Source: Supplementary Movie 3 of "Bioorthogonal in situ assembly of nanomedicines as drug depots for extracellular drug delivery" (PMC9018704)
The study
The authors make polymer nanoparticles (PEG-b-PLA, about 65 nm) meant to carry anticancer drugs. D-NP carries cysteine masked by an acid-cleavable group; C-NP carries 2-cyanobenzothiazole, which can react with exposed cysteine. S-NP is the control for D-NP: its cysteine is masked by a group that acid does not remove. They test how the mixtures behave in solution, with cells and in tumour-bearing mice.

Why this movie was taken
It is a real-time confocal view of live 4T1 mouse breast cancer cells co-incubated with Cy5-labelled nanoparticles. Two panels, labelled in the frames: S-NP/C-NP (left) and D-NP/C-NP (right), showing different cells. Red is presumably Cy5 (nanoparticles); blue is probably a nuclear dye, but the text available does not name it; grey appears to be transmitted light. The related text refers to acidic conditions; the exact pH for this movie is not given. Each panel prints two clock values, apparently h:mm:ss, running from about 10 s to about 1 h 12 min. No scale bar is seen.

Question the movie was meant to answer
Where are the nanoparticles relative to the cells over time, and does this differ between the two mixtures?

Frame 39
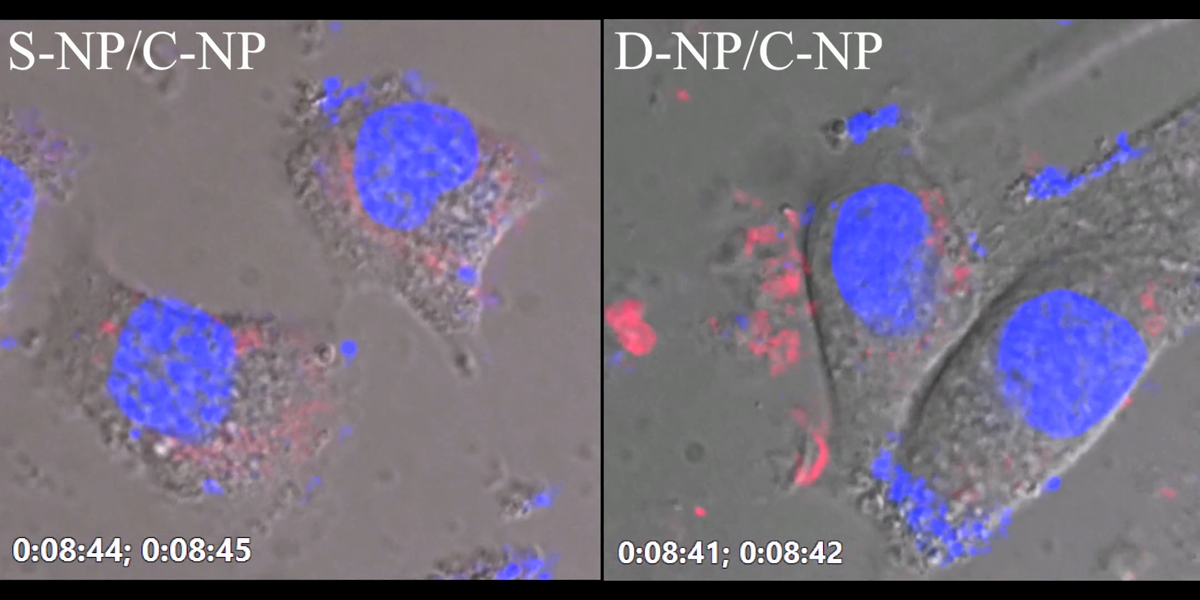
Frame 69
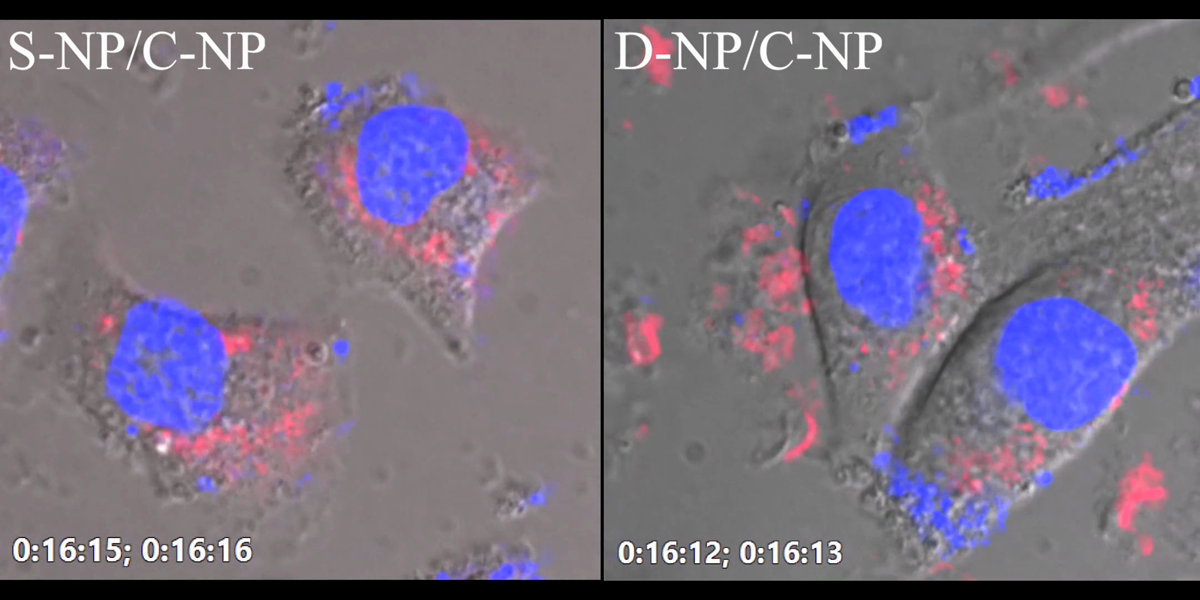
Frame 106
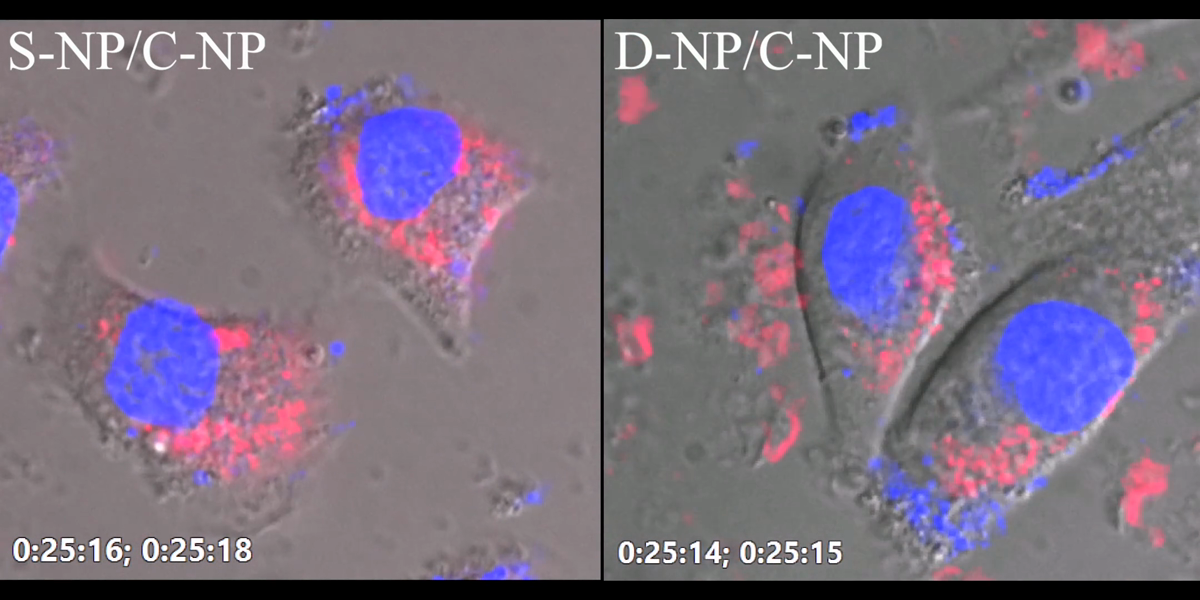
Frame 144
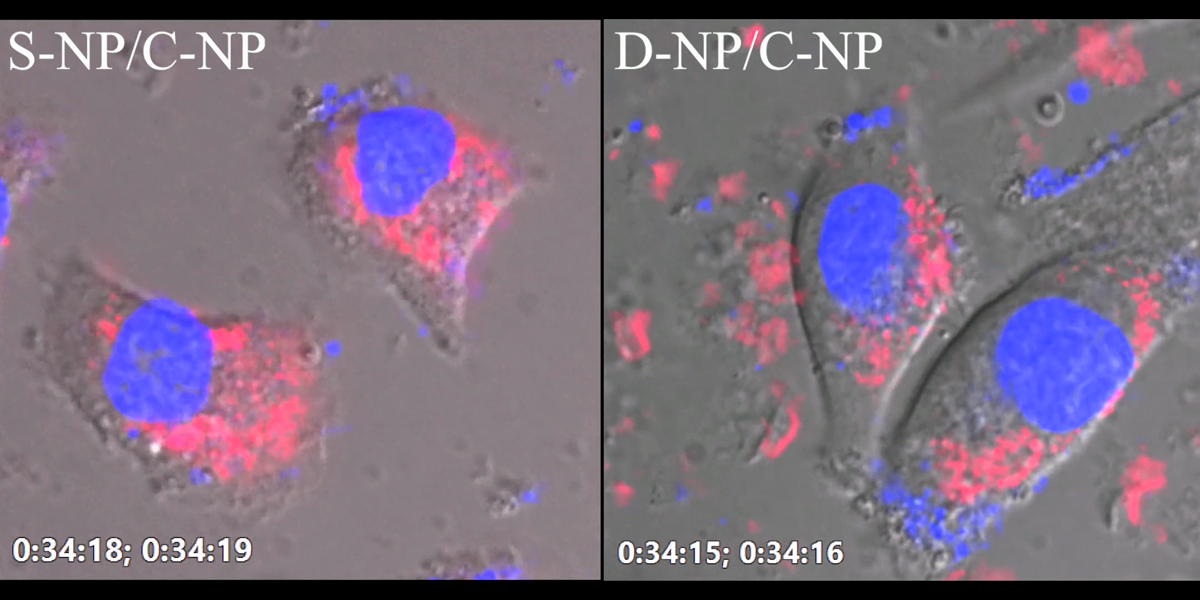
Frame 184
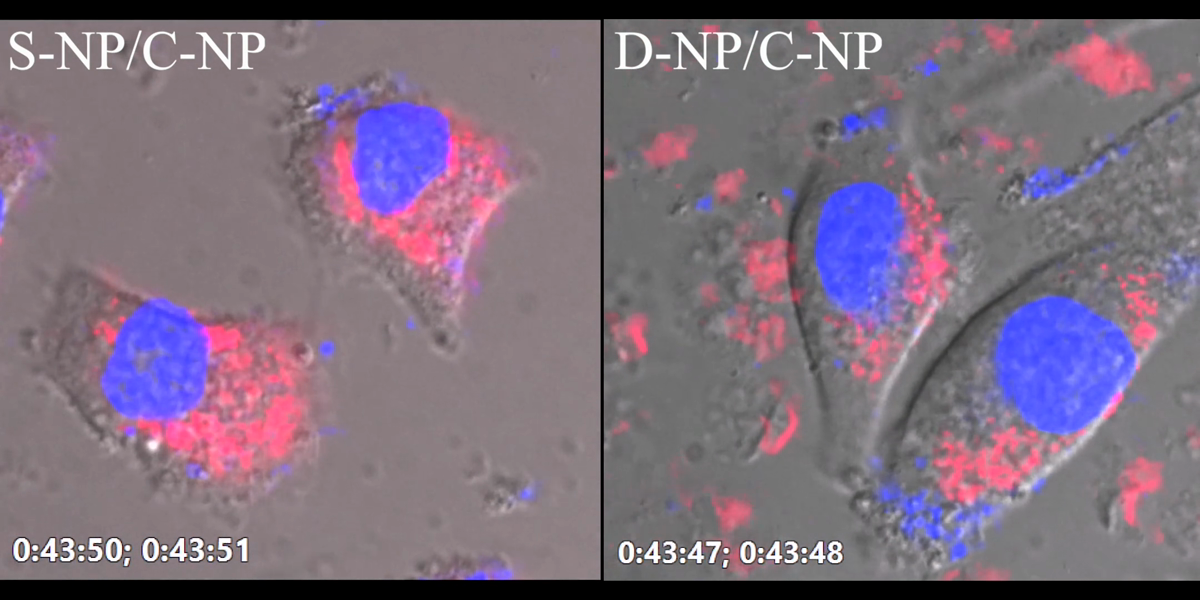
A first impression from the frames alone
Control-cell nuclei shrink, flatten and fold where they face the growing Cy5 mass. Frames: both nuclei start broad and rounded. The upper one flattens or indents on its Cy5-facing side by about 11-16 min and ends smaller and angular. The lower one develops a crease or dark hollow from about 24 min and ends smaller. The upper cell's tail shortens and the lower cell's lamella looks drawn in. Notes put profile loss at 25-30%, against under 5% in D-NP/C-NP. Established: crowded juxtanuclear organelles and loss of spreading tension can both indent or fold nuclei. Inference: heavy vesicle loading or cell contraction deforms the nucleus. The mixture with less visible internal cargo lacks the effect, so it could track dose, but light stress or focus drift could also do it.

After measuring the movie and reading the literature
Nuclei shrink evenly, then on loaded side
Two of two complete nuclei in nanoparticle-filled control cells lose about a quarter of their outline area, first from nearly all sides at about 14-20 minutes and later mostly on the side facing the nanoparticles, but whether the particles, cell contraction, light stress or focus causes this was not tested.

What was not tested comes first: there is no z-stack, no particle-free imaged cell and no loaded but unimaged cell, and each mixture has two complete nuclei. Causes can only be ranked.

Both S-NP/C-NP nuclei do shrink, to 0.76 and 0.73 of their starting outline, and become lumpy. In the upper cell this holds at four of five cut-offs, the lowest failing; in the lower it holds at two, because its mottled interior defeats higher ones.

There are two phases. In the first, beginning at about 14-15 min, the margin draws in on nearly all sides. Cy5-rich and Cy5-poor sides retreat about equally in both nuclei up to frame 106. The test is able to see an effect: an artificial loss of the same size, placed on the Cy5 side, gives correlations of 0.85-0.97. The flat side of the upper nucleus is already there in frame 1, before the Cy5. So cargo is unlikely to have started the shrinkage.

In the second phase, after about 25 min, the first reader's claim fares better. Retreat is greater on the Cy5 side in two of two S nuclei (3.9 against 0.2 px; 6.8 against 2.0 px) and in neither D nucleus. Part of this is the whole nucleus moving 2-3 px away from the cargo; with that taken out, the remainder is weak in the upper cell and suggestive in the lower. Vesicles pressing on the nucleus would do this, but so would retraction of the lamella on that side.

The D mixture is a poor negative control. Its right nucleus falls to 0.86 at about 20 min and partly recovers, but at the highest cut-off the fall is only 2%. Its left nucleus has no early step. Focus drifts, most clearly in D, where debris fades strongly. Beside the lower S nucleus a blue spot lost about 1 px in radius while the nucleus lost about 7, and the upper nucleus stays sharp throughout, so focus alone is unlikely to explain S.

I favour a cell-wide contraction under stress, with the nucleus rounding up and wrinkling. Cells losing their spread shape show this elsewhere, water loss shrinks cells on this time scale, and near-UV light stresses cells. The protocol offers Hoechst at 1:100, 75 min of imaging and particles pre-stirred at pH 6.5. Rounding and its trigger are inference.

Supplementary Fig. 18 and the peer review file show these same cells without comment on nuclei. The other movies have no nuclear dye. What remains is a caution about cell health during imaging, and a weak, late hint that loading matters.

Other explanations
1) Cy5-rich vesicle mass pushes or indents the nucleus, in the late phase only (about 15%). For: late retreat larger on the Cy5 side in 2 of 2 S nuclei, 0 of 2 D; S cells are more loaded. Against: no directional effect before frame 106 in either, although the test would have seen it; S upper had 72% of its loss by frame 90, at under half of its Cy5; late effect weakens once nuclear movement is removed (p 0.11-0.17). 
2) Dose-dependent, non-mechanical effect of uptake, such as toxicity or water loss (about 15%). For: greater, lasting loss in S cells. Against: D right begins earlier at low load; n = 2 per mixture. 
3) Focus drift changing the optical section (about 18% as main cause). For: debris fades; edge width of S lower falls 10 to 3 px and D right 5.6 to 2.7; step in these two depends on threshold. Against: S upper is sharp throughout (1.9-3.3 px) and loses the same at four cut-offs; nearby spot loses ~1 px radius against ~7 px. 
4) Threshold, bleaching or Cy5 overpainting alone (about 2%). For: S lower loses only 3% at cut-off 110. Against: that cut-off fills the mottled interior poorly at the start; outlines are visibly smaller.

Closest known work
Nearest: PMC12910434 (passages opened): lamina wrinkles when HUVECs round up at constant nuclear volume and area; live cells losing spreading show falling nuclear cross-section. Same: smaller, wrinkled outline. Differs: endothelium, drug or shear, height measured. Left as new: only that it occurs during nanoparticle uptake imaging, with late loss on the loaded side. 
PMC6973338 (passages opened): hyperosmotic medium shrinks viable HL-60/S4 cells to 0.61-0.76 of volume in 30-60 min; differs by deliberate shock and suspension cells. 
PMC12738901 (passages opened): near-UV light stress is dose-dependent; no nuclear outline series seen. 
PMC11468280 (passages opened): Hoechst at 57 nM slows proliferation over days; authors cannot exclude phototoxicity with high-resolution objectives. 
PMC5127043 (opening part read): internalised particles make large vesicles and binucleate cells, no acute indentation in what was read. 
PMC13650492, PMC12376529 (abstracts only): nuclear wrinkling. 
No paper on particle cargo indenting a nucleus appeared; a limited search.

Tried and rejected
My first version said retreat bore no relation to Cy5 at any time; a finer test with late intervals overturned that for frames 106-304. My first version called mask choice unimportant; higher cut-offs showed S lower and D right to be sensitive. Spliced frames: none at the step. Loss rate against Cy5-rise rate: 0.38-0.63 in all four cells, so it does not single out cargo in S. First spot tracking failed, redone. DIC outline of the nucleus: not independent, blue overlay leaks into green. D nuclei as directional control: D left gives r 0.59 early, which vanishes (-0.24) once movement is removed, showing that nuclear movement can mimic the effect.

